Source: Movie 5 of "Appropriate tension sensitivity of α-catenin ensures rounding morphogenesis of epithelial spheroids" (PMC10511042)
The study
The authors ask what the tension sensitivity of α-catenin, an actin-binding protein of adherens junctions that binds vinculin when under tension, does in 3D shape changes of epithelial cell masses. They use R2/7 cells, an α-catenin-deficient subclone of the human colorectal cancer line DLD-1, stably expressing chosen α-catenin variants.

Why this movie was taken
It tests variants with increased tension sensitivity. Dispersed cells were seeded in non-adhesive, V-bottomed rectangular microwells, which set an elongated starting shape, and filmed from above by phase contrast; there is no fluorescent marker. Three labelled panels, left to right: 1–402 (C-terminal deletion, hypersensitive), 3RE (R326E/R548E/R551E, increased sensitivity) and L378P (point mutation, hypersensitive). Each shows several neighbouring wells; no wild-type panel is included. The printed clock (hours:minutes after seeding) runs from 00:00 to 48:00, about 10 min per frame. Scale bar 200 µm.

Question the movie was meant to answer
How do the shape and outline of the cell masses change over 48 h, and do the three variants differ?

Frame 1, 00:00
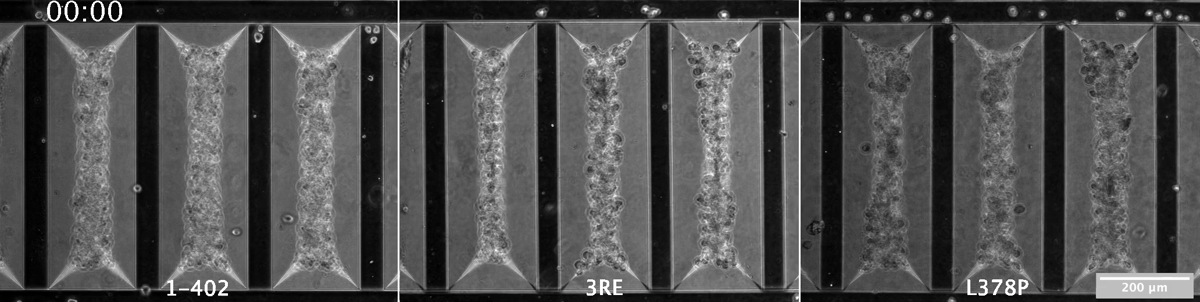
These are colon carcinoma cells whose adhesion machinery has been rebuilt around altered α-catenins. At adherens junctions, E-cadherin binds β-catenin, which binds α-catenin, which binds actin. From other work, actomyosin pull opens α-catenin's middle domain and exposes its vinculin site, and vinculin adds further links to actin. All three variants should recruit vinculin at lower tension than normal. In 3RE, the mutations disrupt salt bridges holding that domain closed, while L378P probably destabilises it. 1–402 lacks the inhibitory segments and its own actin-binding domain, so its link to actin probably depends on vinculin.

Because the wells resist attachment, the cells can hold on mainly to one another. Any shortening, rounding or smoothing of the mass should therefore reflect the balance of adhesion, cortical tension and cell rearrangement. The movie probes how that balance plays out when the sensor is too easily triggered.

At present, the cells have settled along the well floor into bars roughly 500 µm long, a shape imposed by the wells. Individual round cells still bulge from the scalloped margins in all three panels, and a few lie outside, so the cells appear to be packed together but not yet compacted. Bar thickness varies between wells, probably from seeding, so later comparisons must allow for it.

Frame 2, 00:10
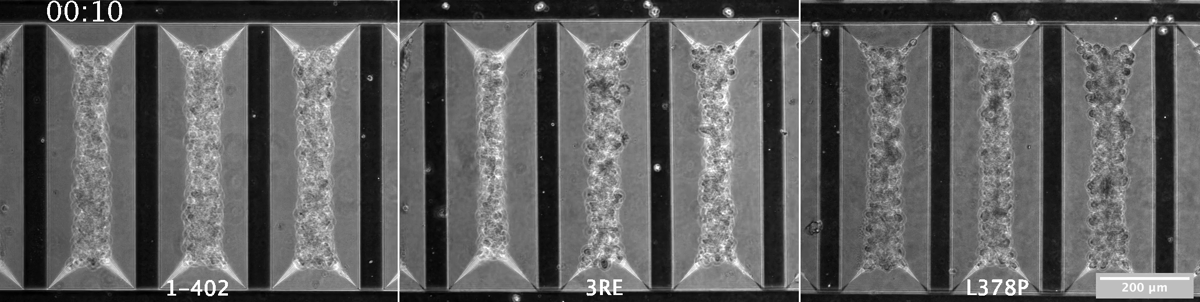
The cells are still settling and shuffling against one another, and the masses have not yet begun to contract as tissues. In all three panels the bars keep their length and approximate width, while individual cells within them and along their margins have changed position, most clearly in L378P, where the heaped cells at one end of the thickest bar are now more evenly spread. Most of the loose cells seen outside the 1–402 bars are gone. Several had been on the flat ridge tops, and in L378P the ridge cells have changed places too, so they were probably swept about by movement of the medium as well as sliding down the slopes; whether any joined a mass cannot be seen.

Such easy reshuffling suggests that contacts are still weak. In other epithelial cells, cadherins can engage within minutes, but building an actomyosin-coupled junction that flattens cells together usually takes longer. Marginal cells remain round and separately outlined, which fits this early stage; a change in illumination and focus sharpens those outlines. No variant difference can be inferred yet.

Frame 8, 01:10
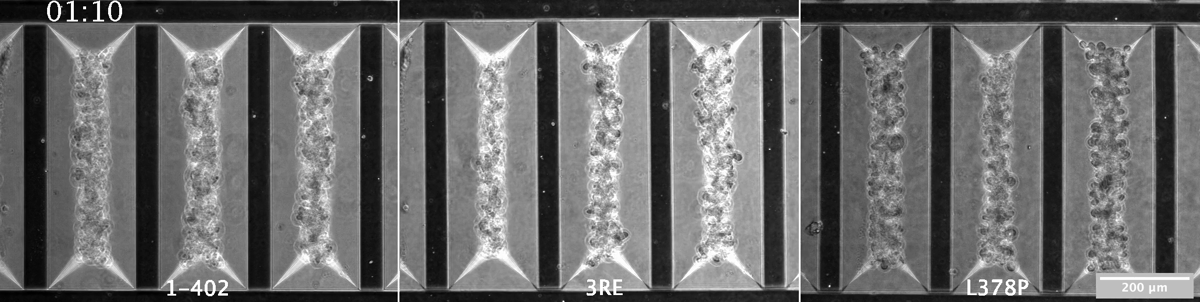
Over this hour the cells appear to be gripping their nearest neighbours and gathering into small clumps, while each mass as a whole has yet to contract. The fine, evenly packed texture gives way gradually to coarser knots of several cells with gaps and notches between them. This is clear in 1–402, which looked the most uniform at 00:10, and in 3RE, where the edge of one bar now dips inward between protruding cells. Focus may add to the contrast, but the change in outline supports real regrouping. The bars stay close to 500 µm long.

E-cadherin contacts are probably forming and pulling cells together locally, before junctions and actin cables link up well enough to carry tension along the bar. Marginal cells still bulge as spheres and shift position every ten minutes, so the surface remains loose rather than a continuous, taut epithelial edge. All three variants show this clumping, so these frames do not yet separate them.

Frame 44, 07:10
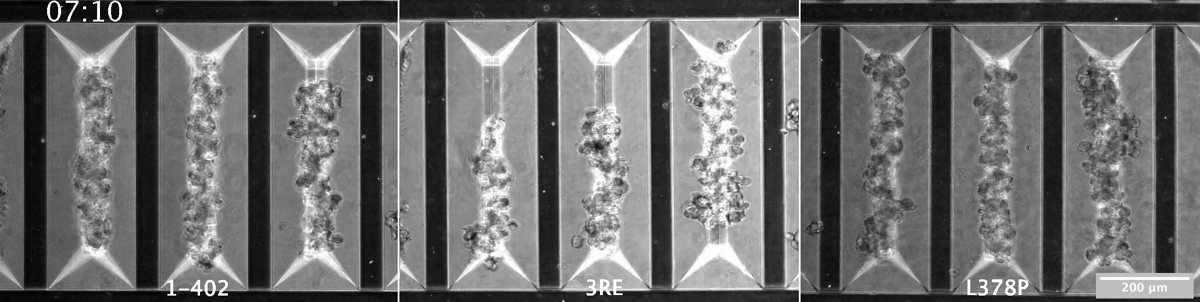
The cell masses are beginning to pull as connected pieces, but the pull is uneven, and clumping still outpaces smoothing. Bare well floor now separates one end of each 3RE mass from the well's end, first in one well by about 04:10 and in the others by about 06:10. The two most withdrawn masses are roughly a quarter to a third shorter. One 1–402 mass has withdrawn slightly, while L378P masses keep nearly their full length.

Shortening is not steady: the middle 3RE mass was more compact at 06:10 and has since partly spread back along its well. That suggests clumps catching, slipping and shifting together, rather than one contracting actomyosin network.

Margins in all variants now bear rounded, grape-like knots of several cells. Cells within knots probably adhere strongly enough to move together, while junctional tension is not yet coordinated between knots. 3RE leads, but few wells, uneven seeding and no wild type make any ranking provisional.

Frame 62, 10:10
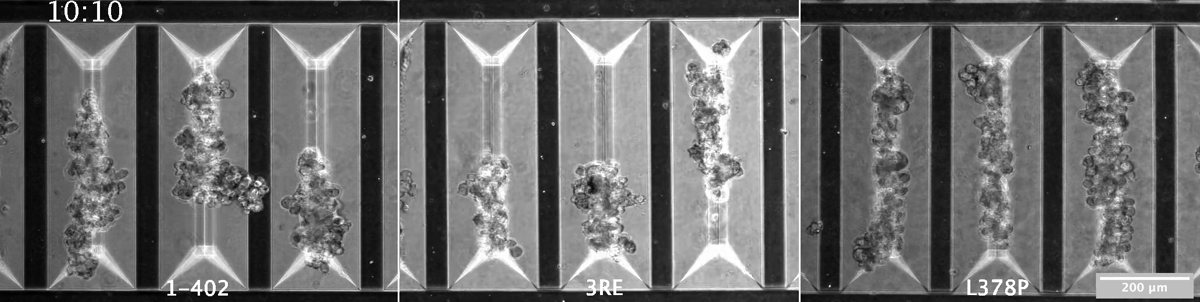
The cell masses now pull hard enough to bend and lift whole pieces of themselves, but they do not hold the new shape. In 1–402, clumps of dozens of cells swing out onto the sloping walls within half an hour. One mass shortened to about 60% of its starting length by 08:40, then lengthened again by 10:10, another still carries a side lobe, and the third has stayed drawn in at little more than half its length. Two 3RE masses have shortened to about half, while the third repeatedly folded its free end sideways before realigning along the floor; it has also left a small cell cluster behind at the well end, separate since about 07:40.

Cells in these clumps move together, so adhesion is holding. Uneven actomyosin pull probably buckles the mass, and slipping contacts or gravity on the slopes let it fall back. Neighbouring wells move at different times and in different directions, which argues against fluid flow. Folding and piling probably account for some of the shortening, since margins remain knobbly.

L378P masses mostly keep their length, with only end lobes shifting. 3RE's earlier lead over 1–402 now looks partly like timing.

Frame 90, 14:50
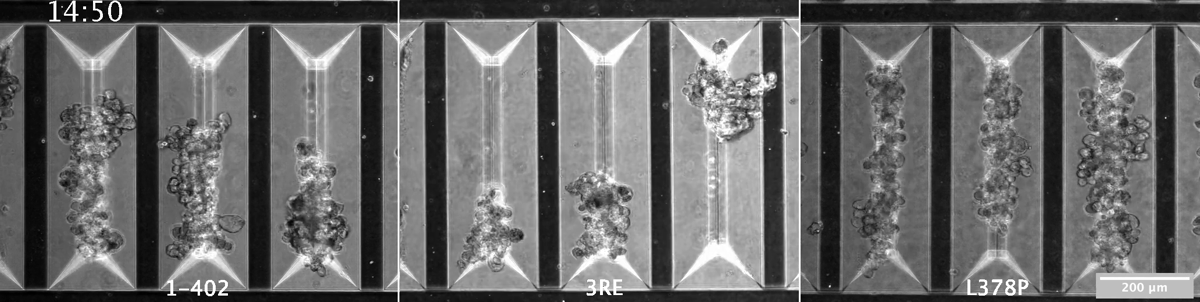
In 3RE the cell masses mostly keep their shortening, while in 1–402 they still slip and stretch out again. The first 1–402 mass shortened by 11:00, re-extended, shortened again at 12:30 and lay along most of its well by 13:20. The middle mass moved to the opposite end within 50 minutes, then lengthened slowly. A mass pulling only on itself cannot shift its own centre, so residual grip, tumbling on the slopes or local flow probably helped; position alone is not contraction.

In 3RE the two short masses stay at about half length or less, and the third folded its free part sideways into a heap at one end. Folding therefore accounts for much of that shortening. At 11:20–11:40 its side lobe also met cells from the next well across the ridge, parting by 11:50, and by 14:20 it reached the ridge again. At this stage 3RE cells, too, can be thrown outward and make brief contacts. L378P remains the most extended, although its middle mass has withdrawn modestly from one end.

All margins remain knobbly, suggesting that cells hold together without a smooth, supracellular actomyosin edge. One 1–402 mass also grew a thin-walled, clear bulge wider than neighbouring cells, perhaps a fluid-filled blister.

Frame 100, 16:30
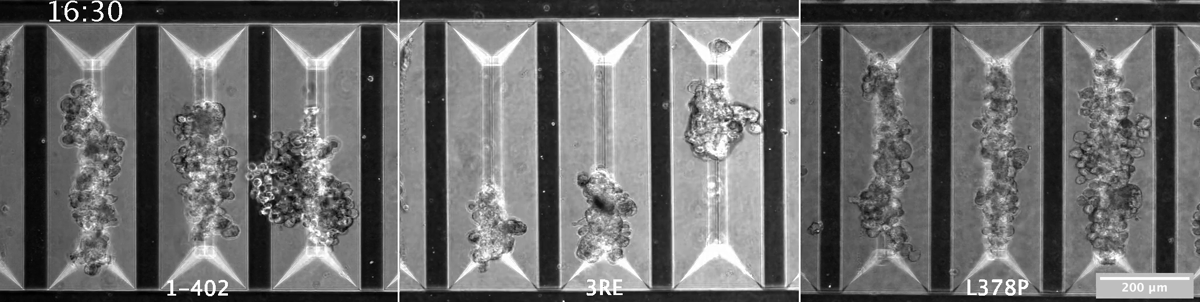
The 1-402 masses still move as connected pieces without holding a form. By 16:00 dozens of cells from the third mass had swung up the slope together. By 16:10 they reached over the ridge and overlapped the neighbour's bulge, though actual contact is unclear, and by 16:30 they formed a broad lobe of bead-like cells. Adhesion is therefore strong enough to carry a clump, but its cells remain round rather than flattened together. Uneven actomyosin pull is probably levering the mass over, although rolling or local flow could help. The middle mass travelled along its well and back, and its clear bulge is no longer visible by 16:30, having collapsed or turned from view.

In 3RE, the third mass drew its folded heap into a rounder body and shortened its side arm, moving clear of the cell cluster it had left at the well end hours earlier. This is better evidence than folding for real compaction. The other two stayed short.

L378P's middle mass re-extended, so its earlier withdrawal was not stable contraction. On the third, a clear, thin-walled bulge wider than its neighbours appeared by 16:10 and was darker by 16:30, perhaps a cyst or blister.

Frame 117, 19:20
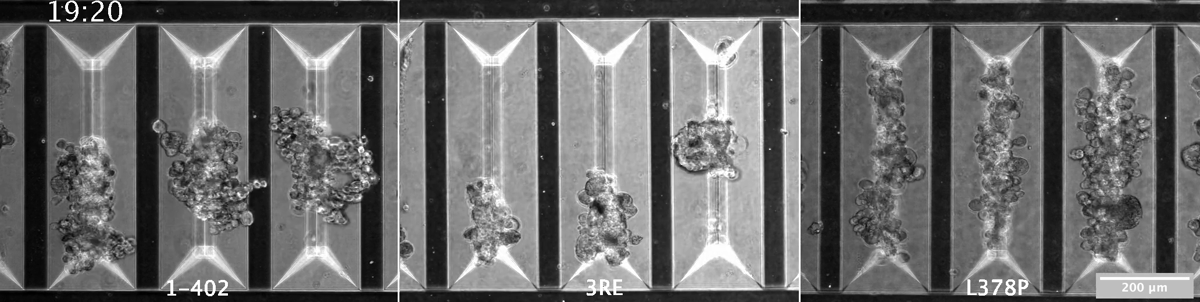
The 1–402 masses are shortening further, but their pull still throws cells outward. The third mass's lobe fell back within ten minutes without visibly dragging its neighbour, so any contact was weak; so quick a return looks like tipping or rolling downslope. That mass later slewed across its well, up both slopes. The first mass drew in to about two-thirds of its 16:30 length by about 18:20 and has since held, its steadiest shortening so far. The middle mass is also shorter, but from 18:00 it pushed clusters up the slope, ending in a chain of round cells over the ridge. Such chains suggest that cells cling by small contacts without tension flattening them together.

In 3RE, the third mass loosened and lengthened around 18:20–18:50, then by 19:20 became a rounder body with a smoother rim. This supports compaction, though it is reversible and tumbling may contribute. Its neighbours barely changed.

L378P masses keep their length. The bulge on the third has become a dark, smooth-edged sphere that widened from about 70 µm at 17:00 to nearly 80 µm at 19:00. A cluster that only compacted should shrink, so a filling cyst or a growing cell group is more likely.

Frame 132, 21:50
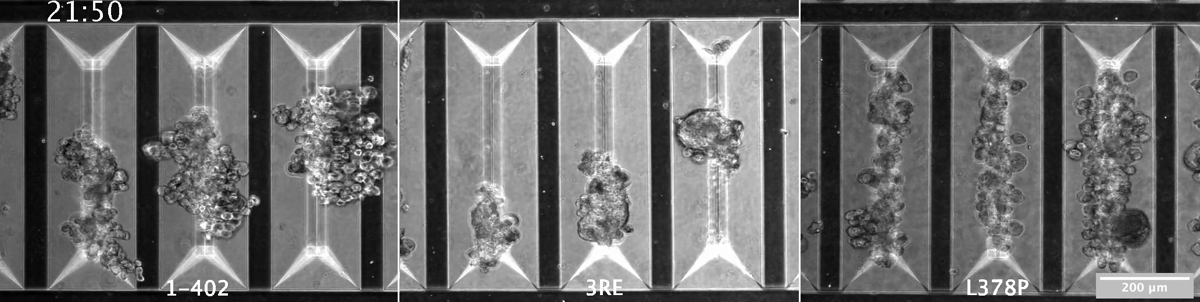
The 3RE cells are beginning to form a continuous surface, which suggests that tension is being shared between junctions instead of stopping at each knot. By 21:20–21:50 the middle mass has a smooth rim around much of its body, and the third is a rounded body with one long, even edge. The first has a smoother core but still carries knobs. Contractile junctions are probably drawing marginal cells flat, although rotation could also bring a smooth face into view.

The 1–402 masses still compact without staying compact. The middle mass's cell chain was drawn back by 19:40, and the mass was nearly round at 20:10, then lengthened again by 21:50. The first mass has narrowed at its waist and trails a tail of small round cells, so its earlier steady shortening did not last. The third spreads as separate, bead-like cells up one slope, consistent with adhesion without stable tension.

L378P masses keep their length. The dark sphere keeps its smooth edge and has widened further, to roughly 85 µm, again pointing to filling or growth of a local structure and not to compaction of the mass.

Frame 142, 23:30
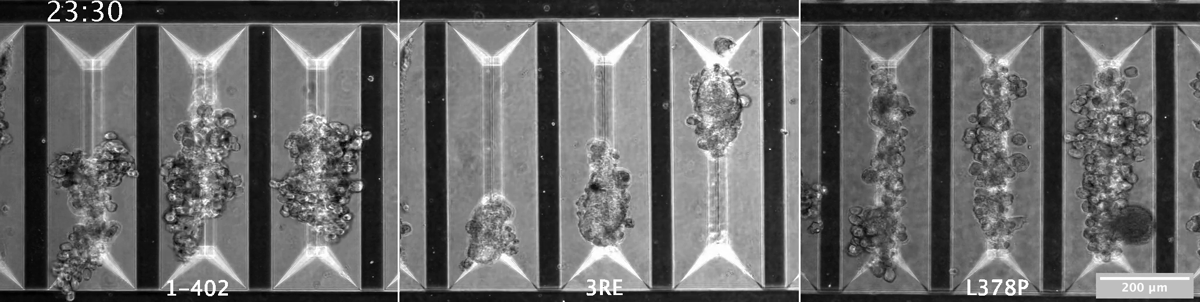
The 3RE cells are extending their continuous surface while the masses still change shape, so a smooth rim does not yet mean a fixed form. The third mass lost its rounded outline by 22:10, shifting toward the nearer well end and turning knobby. By 23:00 it had regathered into an ovoid lying along the well, with long even edges and only scattered knobs. Its 21:50 roundness was therefore partly orientation or a passing state, but the quick return of a smooth edge suggests that junctions now hold surface cells together through reshaping. The first mass is also smoother, and the middle one keeps its smooth body with a narrow, knobby end.

In 1–402, the third mass slid back from the slope and re-centred over the floor by 23:00, yet its cells remain bead-like: gathering without surface flattening. The first mass swung its tail to the opposite slope, and the middle one lengthened again. Adhesion is evidently transmitting movement without stabilising shape.

L378P masses keep their length and knobby margins, and the dark sphere persists.

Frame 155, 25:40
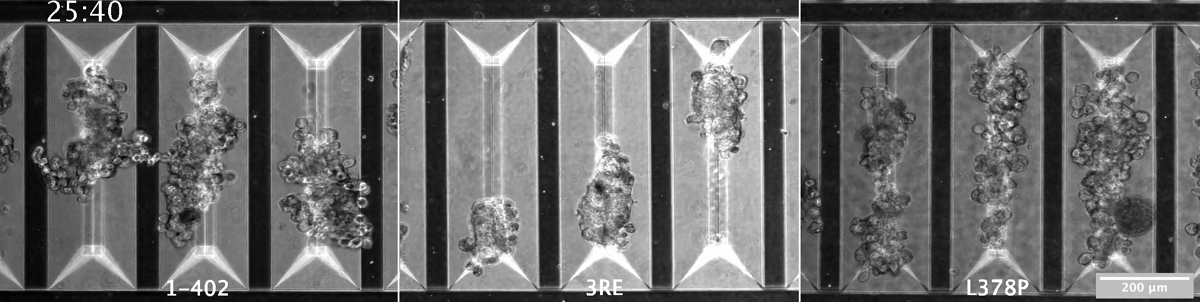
The 1–402 cells in neighbouring wells make contact and keep it while both masses move, which suggests that a few adhesions can bear load even though they do not compact the masses. The first mass swung a clump up its slope by 23:50 and pushed bead-like cells onto the ridge by 24:40. By 25:00 they met cells reaching from the middle mass. The link, several cells wide at first, thinned to little more than single file by 25:20 but still spanned the ridge at 25:40, when the first mass had swung to the opposite end of its well. The bridge stayed roughly in place, so it may have acted as a pivot. Its cells remain mostly round, consistent with small contacts that hold without spreading tension.

The 3RE masses stay short. The middle one keeps its smooth flanks, but the first and third have more marginal knobs again, so their continuous surface is not yet stable.

L378P masses remain long, although the first has narrowed into two lobes joined by a thin neck, suggesting local gathering rather than whole-mass contraction.

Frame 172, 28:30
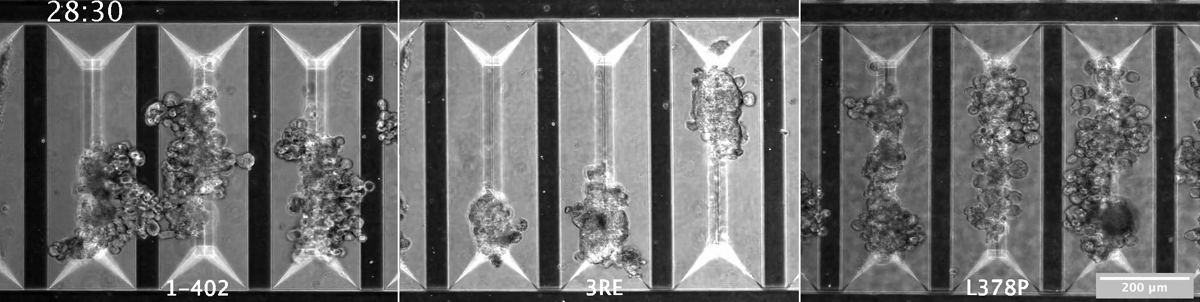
The 1–402 cells broke their bridge and then built a broader one, so contacts between neighbouring masses form readily and can be replaced within an hour or so. The single-file link had parted by 26:20, its round cells staying with the first mass, which shifted to the far end of its well by 27:00. By 27:30 a new chain crossed the ridge nearer that end, and within an hour it became a band many cells wide. More cells probably crowded in from both sides, adding parallel adhesions. They remain bead-like, so the link thickens without its cells flattening together.

In 3RE, the first mass is a small, rounder body with a side cluster, and the third stays short with fairly even flanks. The middle mass drew in its tapering end after 27:30 but became knobbier, so shortening and surface smoothing are separable.

L378P masses remain long. The first mass's thin neck has filled with cells, so its two-lobed form was transient. The dark sphere stayed close to 85–90 µm wide, its growth apparently over, and around 28:20–28:30 it rocked inward over the floor, probably carried by attached cells or rolling downslope.

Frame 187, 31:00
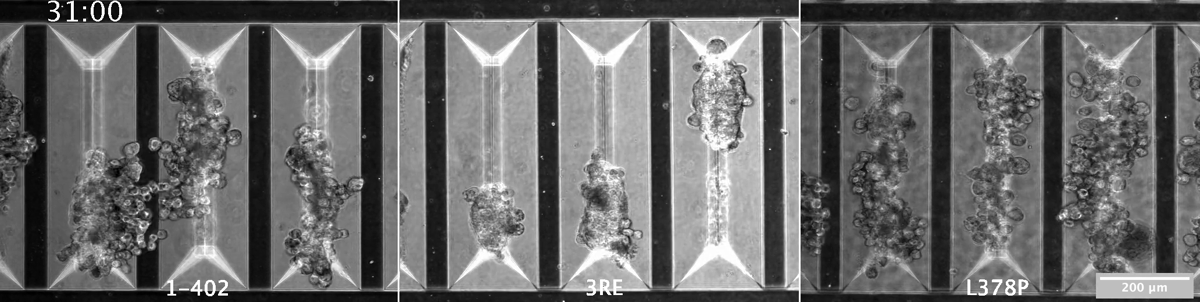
The 1–402 cells have let their broad bridge peel apart, so extra width did not secure it. The band still spanned the ridge at 29:20 with an open gap in it, thinned to a few contacts by 30:10, and was a taut single file of about five cells at 30:40 as the middle mass moved toward its far well end. That chain still holds at 31:00, so individual contacts probably do bear load. Parallel contacts may have failed one after another because tension was not shared between them. The third mass bunched up at 29:40, then became long and narrow again.

In 3RE, the middle mass has absorbed its narrow end into a blunt body with straighter flanks, regaining the smoothness it lost while shortening. The third keeps its compact ovoid, and the first stays short with side cells.

L378P masses remain long and knobby. The dark sphere rocked back outward by 28:50 and kept its edge until about 30:00. By 30:40–31:00 that edge has blurred, perhaps through defocus, covering cells or the start of collapse.

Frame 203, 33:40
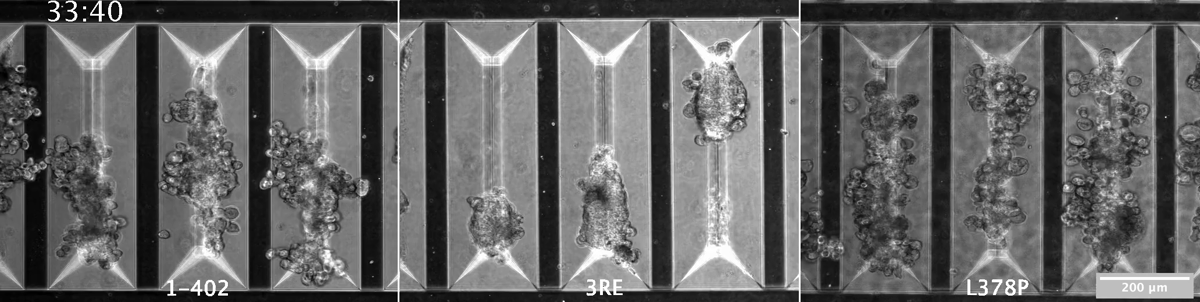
The 1–402 cells have lost their last link across this ridge, while the 3RE cells hold a shape that survives being tipped. The single-file chain had parted by 31:20, its end cells met again at 31:40–32:00, and a clear gap had opened by 32:10. As the first mass withdrew, it left one cell on the far slope, which has stayed there since. That cell's contact failed rather than pulling it along, and weak grip on the wall probably helped. The first mass bunched up by 32:50, then lengthened again, and by 33:40 its cells were meeting others on the ridge at its outer side. The third threw bead-like lobes up both slopes, becoming broader rather than compact.

In 3RE, the third mass tilted up its slope around 32:50–33:10 and returned as much the same ovoid, suggesting internal tension and stable junctions. Its side knobs vanished and then reappeared, so its smoothness partly depends on which face shows. The first is rounder and smoother; the middle keeps straight flanks but tapers again.

L378P masses remain long and knobby. The dark sphere in the third lost its smooth outline by 32:20, leaving an irregular dark region, so it has probably collapsed or been drawn into the mass.

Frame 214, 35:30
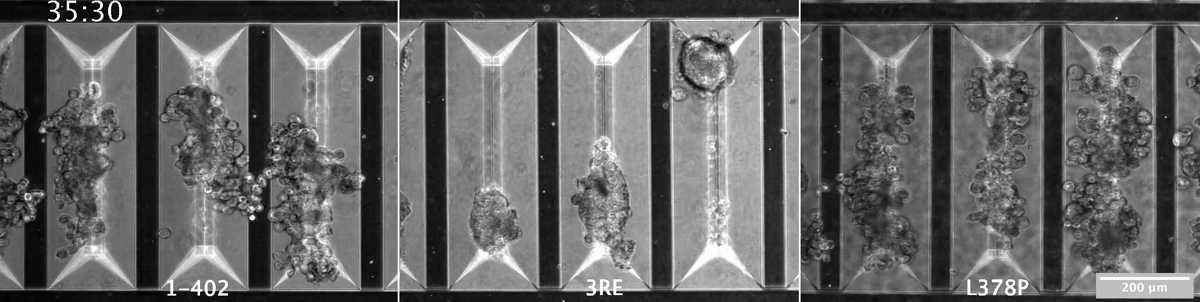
The 3RE cells hold their mass together as one firm body while it changes its stance, so it now presents a rounded outline with a steep, continuous rim. The third mass's ovoid looked shorter from 34:20, shifted onto the end wall by 35:10 and is nearly circular at 35:30. The circle is about 115 µm across, close to the width of the earlier ovoid, which had been roughly 200 µm long. So the change is more likely an ovoid tipping end-on than contraction into a sphere. Its even rim still suggests that surface cells are held by junctions that share tension. A round cell beside it stayed on the slope when the mass moved, so not all marginal cells are tightly coupled. The first 3RE mass is smoother, while the middle keeps a narrow tip and basal knobs.

In 1–402, the first mass was joined to its outer neighbour across the ridge until about 34:30, then parted by 34:40 and re-extended along its well. By 35:30 the middle mass had swung bead-like cells over the other ridge to, or nearly to, the third. Its cells again reach outward without flattening together.

L378P masses stay long and knobby, still showing local lobes rather than whole-mass compaction.

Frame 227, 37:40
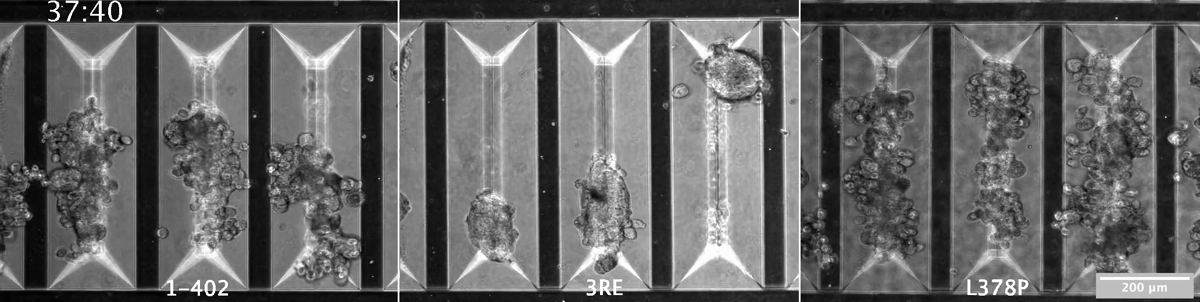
The 3RE cells keep their mass together as one body while it tips, and that explains much of its apparent rounding. The third mass was nearly circular until 36:10, looked like an elongated ovoid by 36:40, and shortened again by 37:20. So fast a return supports the reading that the circle was largely an ovoid seen end-on. Its coherence points to load-bearing junctions, but knobs now interrupt its rim. The middle mass has drawn in some of its narrow tip and keeps straight flanks, and the first remains a compact oval.

The 1–402 cells lost any contact between the middle and third masses by 35:50. The middle mass then gathered its side arm back along the floor. The third also shed a small clump onto its outer slope by about 35:50 and pinched to a narrow neck between two knobby lobes by 37:20, although its ends drew only modestly closer. Its cells probably pull locally towards separate clusters, without tension spreading through the whole mass. The first mass was linked again to its outer neighbour by a short cell chain at 37:40.

L378P masses remain long and knobby, with only local rearrangement.

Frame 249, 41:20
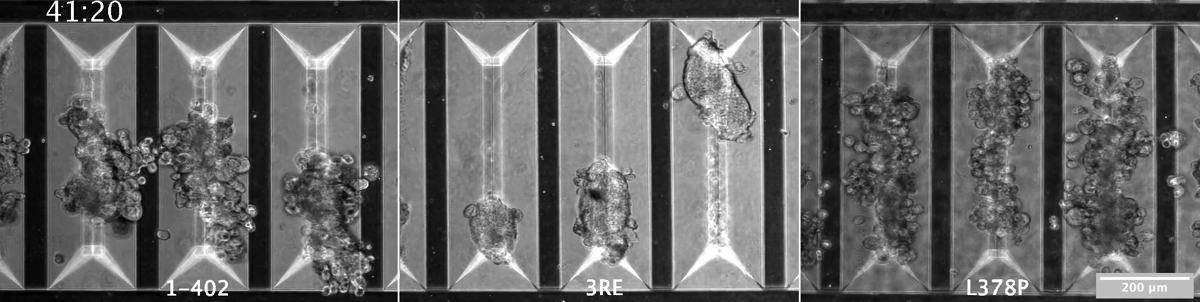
The 1–402 cells keep exchanging one fragile contact for another, while the 3RE cells hold a compact, elongated body. The first 1–402 mass was linked by a thin chain to the well on its outer side until at least 38:50. By 39:30 the chain had parted and the mass had moved toward the opposite well end. It swung back toward the middle mass by 40:40, and by 41:20 bead-like cells met across that ridge. Their adhesions probably form readily but fail singly because tension is poorly shared. The third mass filled its narrow neck and bunched toward one end, shortening while staying knobby.

In 3RE, the third mass reverted from near-round to an ovoid about 240 µm long by 39:30 and held it, with long smooth flanks. This supports the end-on reading at 35:30: its cells probably share enough surface tension to smooth the rim, but have not made a sphere. The middle mass drew in its narrow tip into a blunter body, and the first stays compact.

L378P masses remain long and knobby.

